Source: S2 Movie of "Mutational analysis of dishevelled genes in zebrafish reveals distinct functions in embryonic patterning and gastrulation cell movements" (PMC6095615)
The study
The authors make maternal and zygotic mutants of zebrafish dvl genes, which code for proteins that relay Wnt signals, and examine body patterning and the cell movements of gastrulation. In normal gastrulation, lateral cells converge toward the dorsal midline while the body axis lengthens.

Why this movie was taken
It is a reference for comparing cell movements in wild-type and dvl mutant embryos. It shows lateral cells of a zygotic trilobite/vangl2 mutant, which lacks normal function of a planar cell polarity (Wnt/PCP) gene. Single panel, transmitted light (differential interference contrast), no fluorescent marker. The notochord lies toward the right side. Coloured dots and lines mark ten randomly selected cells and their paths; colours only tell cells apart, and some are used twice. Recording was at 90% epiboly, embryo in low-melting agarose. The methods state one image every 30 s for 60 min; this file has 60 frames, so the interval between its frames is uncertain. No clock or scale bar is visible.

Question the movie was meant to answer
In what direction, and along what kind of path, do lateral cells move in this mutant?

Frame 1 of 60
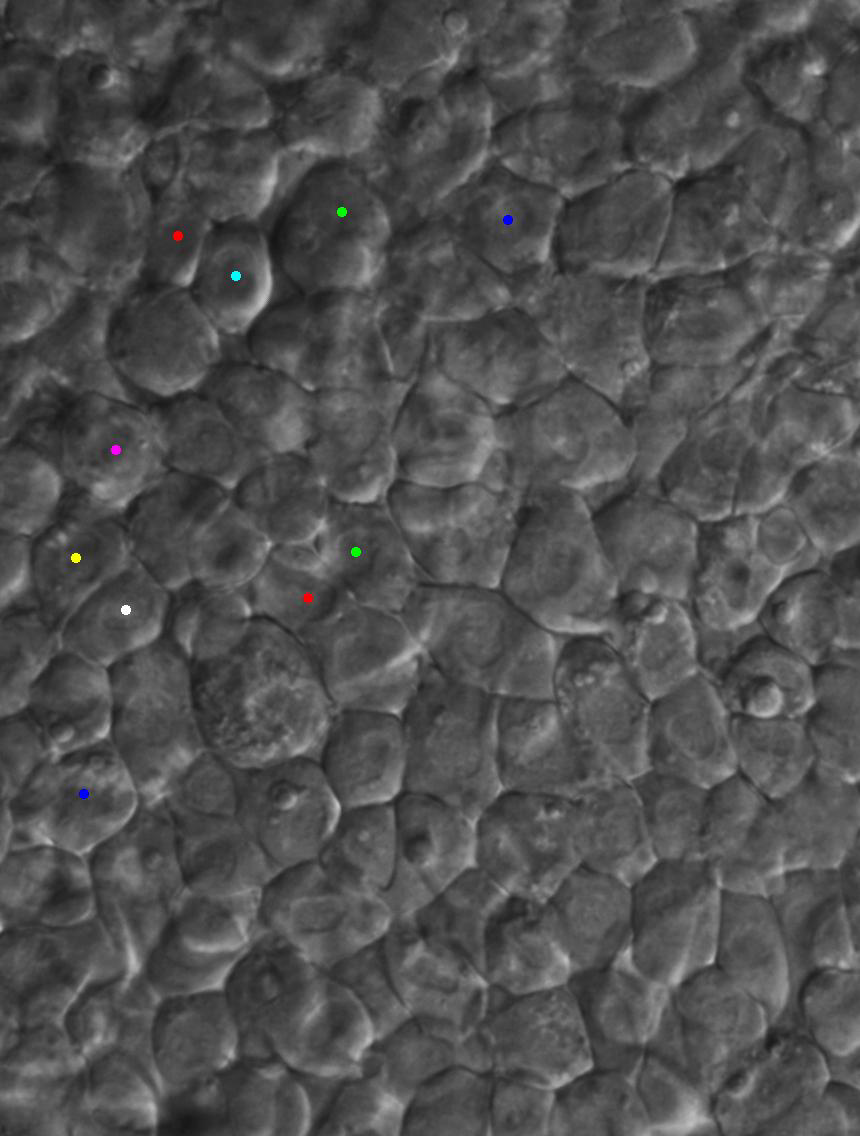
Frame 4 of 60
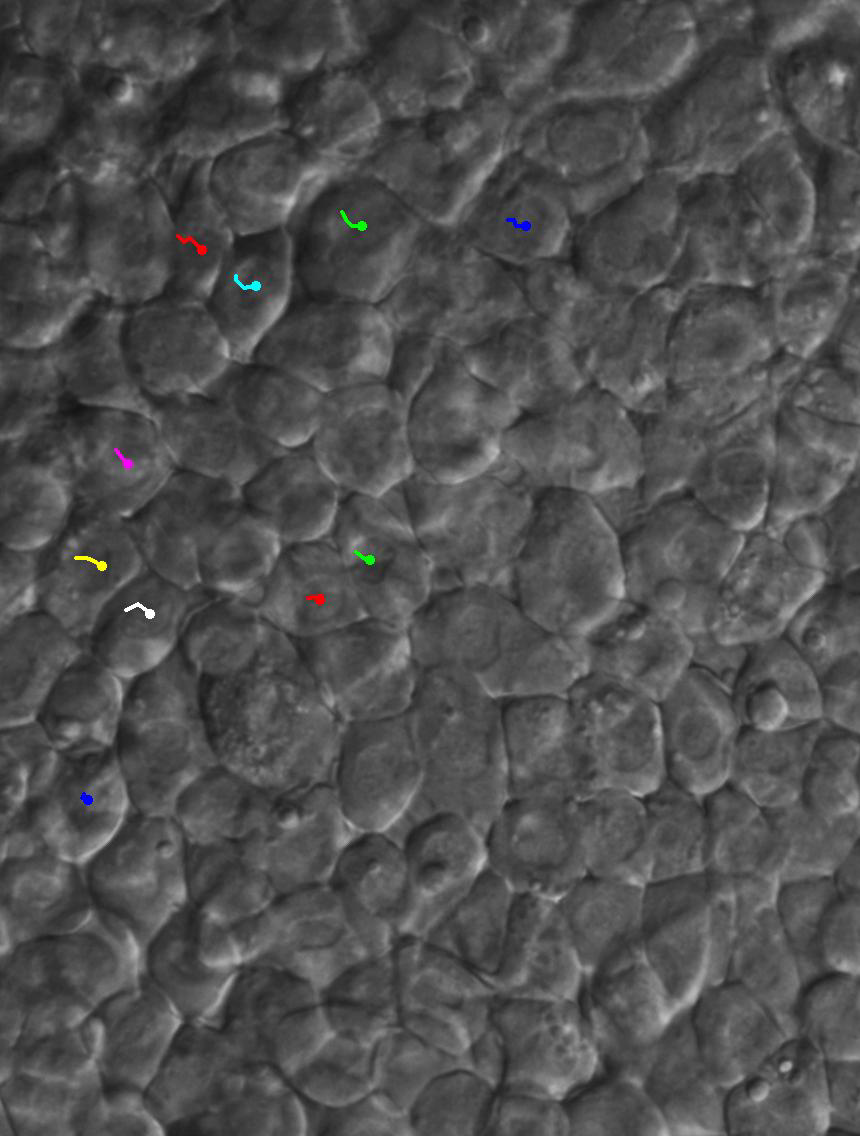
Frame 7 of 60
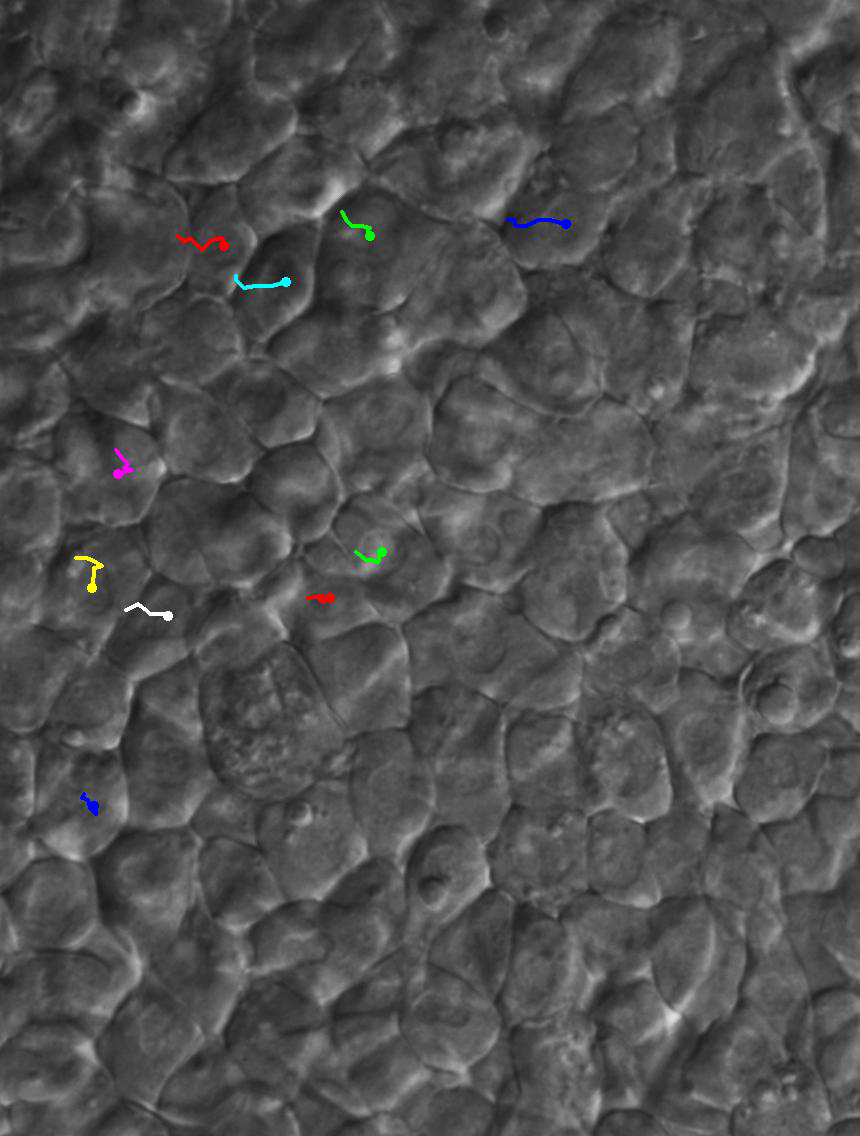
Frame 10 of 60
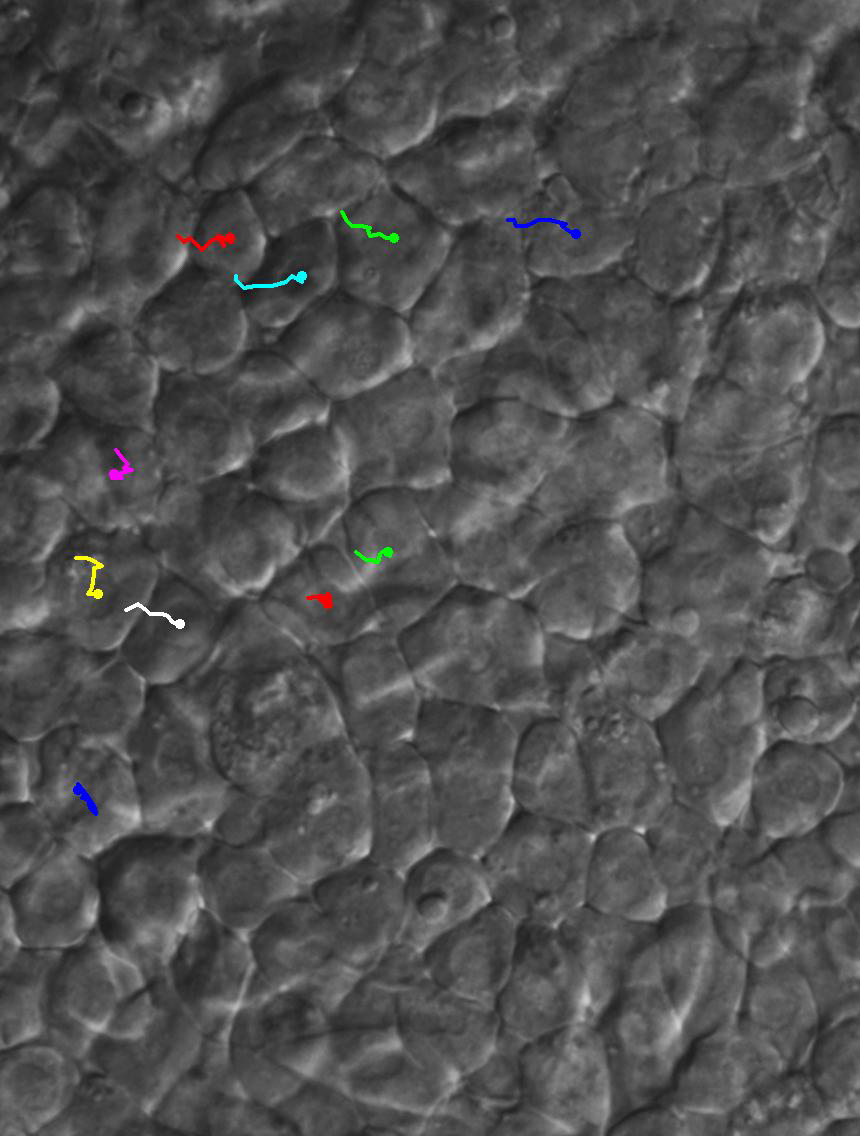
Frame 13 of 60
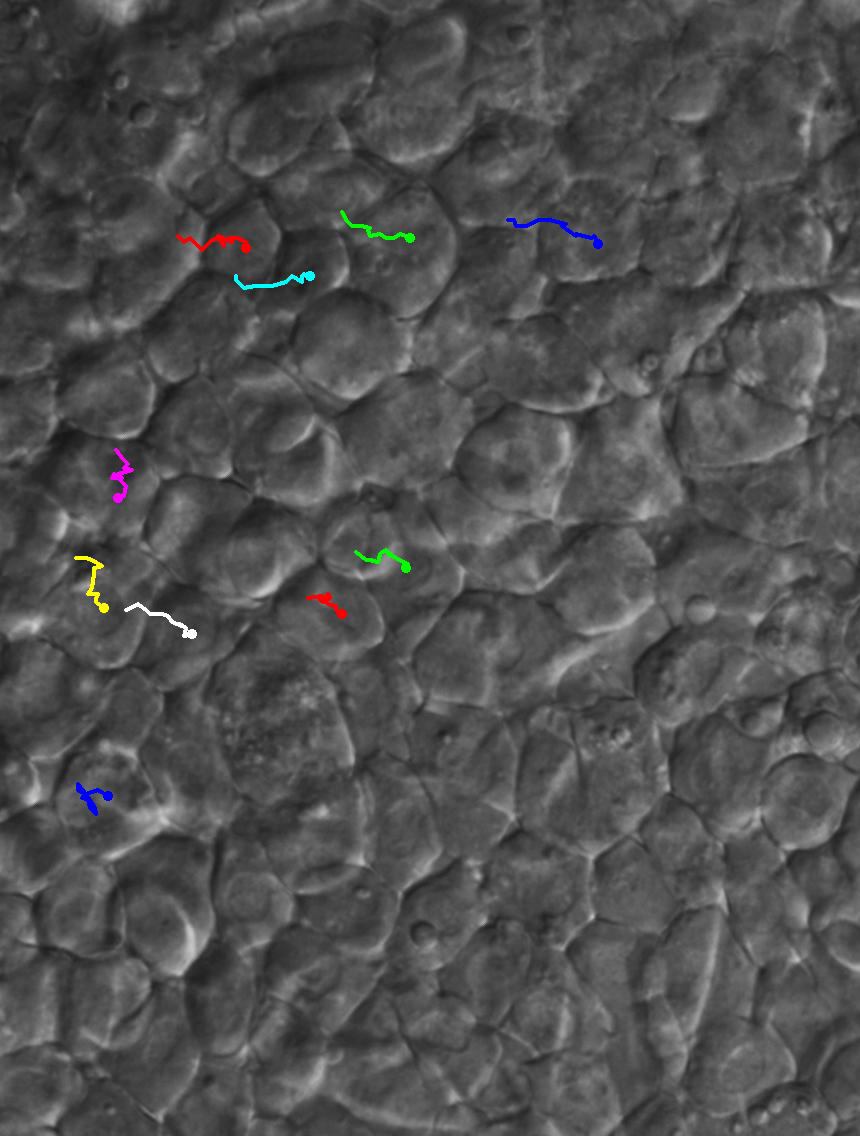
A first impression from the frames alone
The tracked patch grows along both axes, so the tissue seems to dilate in plane instead of converging. Seen: reading the marks off the panels, the spread of the ten cells (standard deviation) grows by roughly a quarter mediolaterally and roughly a seventh along the axis, so the array covers perhaps two fifths more area. Convergence and extension should narrow one axis while lengthening the other. Earlier notes treated the mediolateral widening and the graded axial slip separately; together they imply area gain. Cells at the end do not look obviously two fifths larger, which leaves room for cells entering the plane. Inference: deep cells may be intercalating radially, or the sheet thinning, while planar intercalation is weak. Small profiles appearing at junctions would fit, but focus changes too. The estimate comes from ten cells and from track points read at contact-sheet resolution.

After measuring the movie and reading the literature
Embryo tissue spreads in plane, mutant or not
In this one vangl2 mutant fish embryo the side tissue gains roughly a sixth in visible area without clearly narrowing, but the one normal embryo filmed gains a similar area, so spreading alone does not mark the mutant.

First, what could not be tested: the files hold one focal plane and one embryo per genotype, so tissue thickness, cell entry and repeatability are out of reach. The one control that could be run, wild type, came out against a mutant-specific effect.

In normal gastrulation lateral tissue narrows toward the midline and lengthens along the body. The first reader noticed that ten marked cells in a vangl2 mutant spread apart along both axes. That reading is right. All ten of ten marks, recovered to their endpoints, spread 1.24-fold mediolaterally and 1.14-fold axially, and the patch area grows by about a third; removing any one cell leaves 1.29-1.42.

The unmarked tissue spreads too, but less. Texture tracking, which recovers known warps, gives log area +0.16 for the field, mostly axial (+0.13), with mediolateral strain +0.03 and an interval including zero. Running time backward flips the signs, so this is not a built-in bias. The gain is uneven: positive in four of four quadrants, but clearly above zero in only two. Dense tracking also lags the hand-marked cells slightly in the mediolateral direction. So the tissue does not clearly narrow, and "dilates along both axes" holds for the marked patch and upper half only.

All four of four movies gain area across the field: wild type +0.20, vangl2 +0.16, and two dvl genotypes +0.10 and +0.15, also over matched durations. Yet only 7 of 16 quadrants are individually clear, and three are negative. What differs more is the axial part: +0.26 in the wild-type embryo, +0.13 in vangl2, +0.07 and 0.00 in the dvl mutants. I do not claim this as a genotype effect, because wild type varies as much across its own field in total area and mediolateral strain, and field positions are unmatched.

The cause is untested. Thinning, cell entry, larger profiles and a moving focal plane would look alike. Some marked cells look larger late, texture scale rises 1.22-fold but is an insensitive measure, and outlines overlap more. Radial intercalation stays an inference.

Fig 9 and the text report irregular, posteriorly directed tracks and a trajectory ratio, with no strain, area or thickness. The nearest paper opened, PMC8481280, already maps wild-type strain, with ventral expansion and radial compaction between dorsal and ventral. What is left as new is a measurement in three single mutant embryos.

Verdict: a real measurement, overstated by the ten cells, shared with wild type and probably ordinary. Matched fields, several embryos and z-stacks would decide whether PCP sets the direction of spreading more than its amount.

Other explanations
1) Focus drifting through layers. For: overlapping outlines and changed-looking cells by frames 40-60. Against: coarse sharpness steady, 1.10 to 1.07, and axial strain positive in 6 of 6 time segments; marked cells mostly followable. Not excluded. About 15% as main cause.
2) Cell profiles enlarging in plane, without cell entry. For: texture scale x1.22 late in this movie; a few marked cells (top blue, white) look larger by eye. Against: WT texture scale is 0.97 despite its area gain, and the measure responds weakly to known warps. Not measured by outlines. About 30%, compatible with the best explanation.
3) Small sample and shear in the ten cells. Explains much of the excess of 34% over 16-22% and of the ML figure, not the remaining gain.
4) Field position or curvature. The field is about 110 x 145 um from the Fig 9 bar; inferred foreshortening is a few per cent. Position can explain differences BETWEEN movies (see quadrants); curvature is under 10% as sole cause of the gain.
5) Mutant-specific radial intercalation. WT dilates as much; entry not measurable. About 10%.

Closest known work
Nearest opened: PMC8481280 (passages read), whole-embryo strain maps of zebrafish gastrulation. Same: strain and divergence at these stages, dorsal ML compaction with AP expansion, ventral ML expansion, early radial compaction midway between dorsal and ventral, and a strain-trace change spreading from the ventral side before 100% epiboly (its sign was not checked in the figure). Differs: 3D nuclei, wild type and the Wnt inhibitor C59. Left as new: only in-plane area and axial strain in one vangl2 and two dvl-mutant embryos.
PMC7250581 (passages read): C&E reduced but not abolished in vangl2-morphant explants and, citing Jessen 2002, in trilobite embryos; no lateral area strain seen in the passages read.
PMC3744077 (abstract only): non-directional radial intercalation in earlier wild-type epiboly.
Yin 2008 (presomitic mesoderm intercalation) is a lead from memory; searches did not return it and it was not read.

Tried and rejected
A first dot tracker lost marks at line crossings and was replaced. Ten-cell strain in the other movies is not a usable control: WT and Zdvl2;MZdvl3a marks span only about 60 px SD in x and J intervals run about 0.2-2.0. Advection against hand marks is poor elsewhere: median miss 47 px in WT, 45 px in Zdvl2;MZdvl3a, 126 px in MZdvl2;MZdvl3a, with ML lag of 36, 28 and 20 px, so only mean gradients are used there. Texture scale as cell size was rejected as insensitive. Cell counts and outline areas were judged unreliable with overlapping DIC outlines. Mutant-specific dilation was rejected because WT shows it. An earlier thought that the axial ordering matches Fig 9 severity was dropped: 9Q has no vangl2 embryo.

